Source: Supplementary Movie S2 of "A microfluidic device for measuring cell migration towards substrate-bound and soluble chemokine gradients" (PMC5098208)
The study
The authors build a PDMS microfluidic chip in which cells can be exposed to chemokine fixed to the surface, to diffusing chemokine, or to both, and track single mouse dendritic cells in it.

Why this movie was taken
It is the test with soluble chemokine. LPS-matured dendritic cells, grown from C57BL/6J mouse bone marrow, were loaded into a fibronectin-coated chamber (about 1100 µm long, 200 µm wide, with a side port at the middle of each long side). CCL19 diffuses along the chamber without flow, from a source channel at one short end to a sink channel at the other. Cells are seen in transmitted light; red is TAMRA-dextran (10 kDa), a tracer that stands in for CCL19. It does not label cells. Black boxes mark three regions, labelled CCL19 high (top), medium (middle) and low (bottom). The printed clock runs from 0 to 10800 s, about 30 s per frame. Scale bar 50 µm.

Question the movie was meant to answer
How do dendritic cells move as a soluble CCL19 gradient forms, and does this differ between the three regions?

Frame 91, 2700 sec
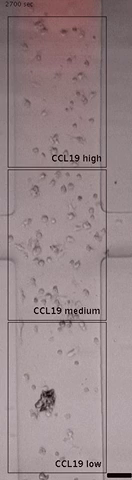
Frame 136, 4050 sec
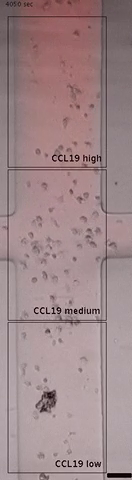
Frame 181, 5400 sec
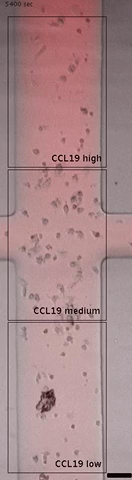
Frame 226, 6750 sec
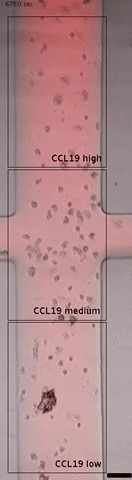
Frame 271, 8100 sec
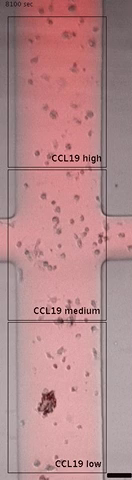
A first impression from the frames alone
Medium cells take far longer than high cells to turn tracer arrival into a climb. Seen: upper-high cells share a source-directed movement within about 10 min of the first tracer pulse. Tracer is detectable at port level by about 3300 s and obvious by 3840 s, yet upper-medium cells climb clearly only from about 6800 s, roughly 50 min later. Until then they crawl and polarize in mixed directions, so they are motile. Inference: the delay is longer than tracer transport. A steepness threshold, slow recovery from early CCR7 desensitization, a need for prolonged exposure, or crowding could explain it. Established: CCL19 strongly internalizes CCR7, so exposure history can matter. A first contact by a slow shallow rise may prime cells differently from a steep front.

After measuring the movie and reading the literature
Immune cells climb long after dye arrives
In one chamber slowly filling with a chemical attractant, most dendritic cells wandered for roughly an hour after the tracer dye reached them before climbing steadily toward the source, and the paper's own figure already shows this late, position-dependent start.

The finding says medium-region dendritic cells take far longer than high-region cells to turn tracer arrival into a climb. Against it first: when cells are compared at equal time since local tracer arrival, the whole high box and upper-medium do not differ in any age bin. Only the topmost band at 15-30 min (8 tracks against 14), and rows 60-110 at 60-90 min, stand out among 15 comparisons. Movie S3 does not show medium later than high.

What is real is a lag. Tracer reaches upper-medium by about 2800 s. At 3330-4500 s only 1 of 11 tracks had moved up by 15 um and 2 had moved down, with step bias -0.21 (CI -0.41 to 0.04), although cells kept crawling. At 4530-6780 s, 10 of 23 moved up and 3 down, while step bias was still 0.06 (CI -0.16 to 0.29). Firm bias comes after 8160 s (0.47, CI 0.27 to 0.67; 9 up, 1 down of 16). The start is therefore gradual, 30 to 90 min after tracer. The climb the reader dated to 6800 s is mostly in the lower half of the high box, which was also late (0.05 at 4530-6780 s, then 0.42). The early top response is small: 3 of 6 and 5 of 11 tracks. Before tracer entry step bias is near zero, late climbs are detected by the same tracker, and the raw kymograph agrees.

The cause is untested. Bias is associated with local tracer level (0.25) more than slope (0.06), and level keeps a small effect once exposure time is given (0.12) whereas exposure keeps none given level (-0.04); but the two are nearly the same variable (0.94). A tracer-slope threshold and crowding are poorly supported. One level threshold also fails, since port and low cells stay near zero at levels where cells above climb. CCL19 lagging the dextran remains possible, because CCL19 is not imaged. Desensitization or priming has no specific support.

The source paper plots the late, position-dependent rise in Fig 4e and ties directionality to rising CCL19; Fig S4 shows fast but undirected cells at low CCL19. It does not state the lag behind tracer. Nearest later work, PMC9395945, shows undirected cells in shallow CCL19 gradients.

Verdict: a real lag in one chamber, a mostly unsupported regional contrast, largely already plotted.

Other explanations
A) True CCL19 lags the dextran (binding, uptake) and is locally steeper; about 20%. For: in simulation slope predicts bias better if diffusion is slowed (0.32 at no retardation, 0.51-0.55 at 4-20 fold); PMC9234131 finds dextran and CCL19 differ in collagen. Against: level alone does as well (0.60); no gel here; PMC9395945 reports similar diffusion of dextran and labelled CCL19; the source Methods expect the same. Untestable: CCL19 is unlabelled.
B) Slow adaptation, CCR7 desensitization or prolonged-exposure priming; about 10%. For: bias rises with exposure within every slope class. Against: no effect of exposure once level is given (-0.04); port and low cells stay near zero after 90 min or more. The two variables are nearly collinear, so it is not excluded.
C) Slope or relative-slope threshold as read from the tracer; about 5%. Upper-medium slope is about 1.5 units/20 um at frames 121-161, similar to when cells climb; relative slope falls as bias rises.
D) Crowding; about 3%. Above 50 units bias is 0.45, 0.58, 0.57, 0.57 at 0, 1, 2, 3+ neighbours; below 50 about 0 at all densities.
E) Small numbers and short tracks exaggerate the high-medium contrast: about 10% as the main story, and likely contributing. Matched-age comparison of the whole boxes shows no difference.
F) Drift or tracking error; about 2%: drift opposes the climb, was removed, and the raw kymograph agrees.

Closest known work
Nearest: PMC5098208 (source, opened): same cells, same assay, Fig 4e. Left as new: only a rough lag after tracer arrival (30-90 min, one chamber) and the finding that tracer slope predicts bias poorly.
PMC9395945 (opened): mouse BM-DCs on 2D fibronectin; steep stable CCL19 gradient x-FMI 0.62, shallow region or plateau below 0.06; argues for spatial sensing. Same: motile but undirected in weak cue. Differs: gradient set in about 3 min, top 50 nM, no lag measured.
PMC9234131 (opened, passages): dextran and labelled CCL19 profiles differ in 3D collagen. Differs: gel.
PMC8033042 (opened): human mDCs under agar move as a wave at about 1 h, matching dextran arrival; contrasts with the lag here but is coarse in time.
PMC7066204 (opened, passages): modelled self-generated gradients with a start delay; a possible mechanism, not a DC/CCL19 test.

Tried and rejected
Medium slower than high at matched exposure: not supported for the whole boxes. Slope, relative slope and occupancy difference (K 5, 15, 40) as predictors: weak or wrong sign. Crowding: no effect within level classes. A single level threshold: fails in port and low. Retarded-CCL19 simulation: improves slope but does not beat level, far boundary assumed. My first wording, no climb before about 8100 s, was narrowed after track counts gave 10 up / 3 down of 23 at 4530-6780 s. Searches found no paper measuring this lag in DCs; that is not proof of absence. Limits: one chamber, 132 px wide, 8-30 tracks per bin, fragmented tracks, tracer in display units, no movie with the final gradient imposed at once.

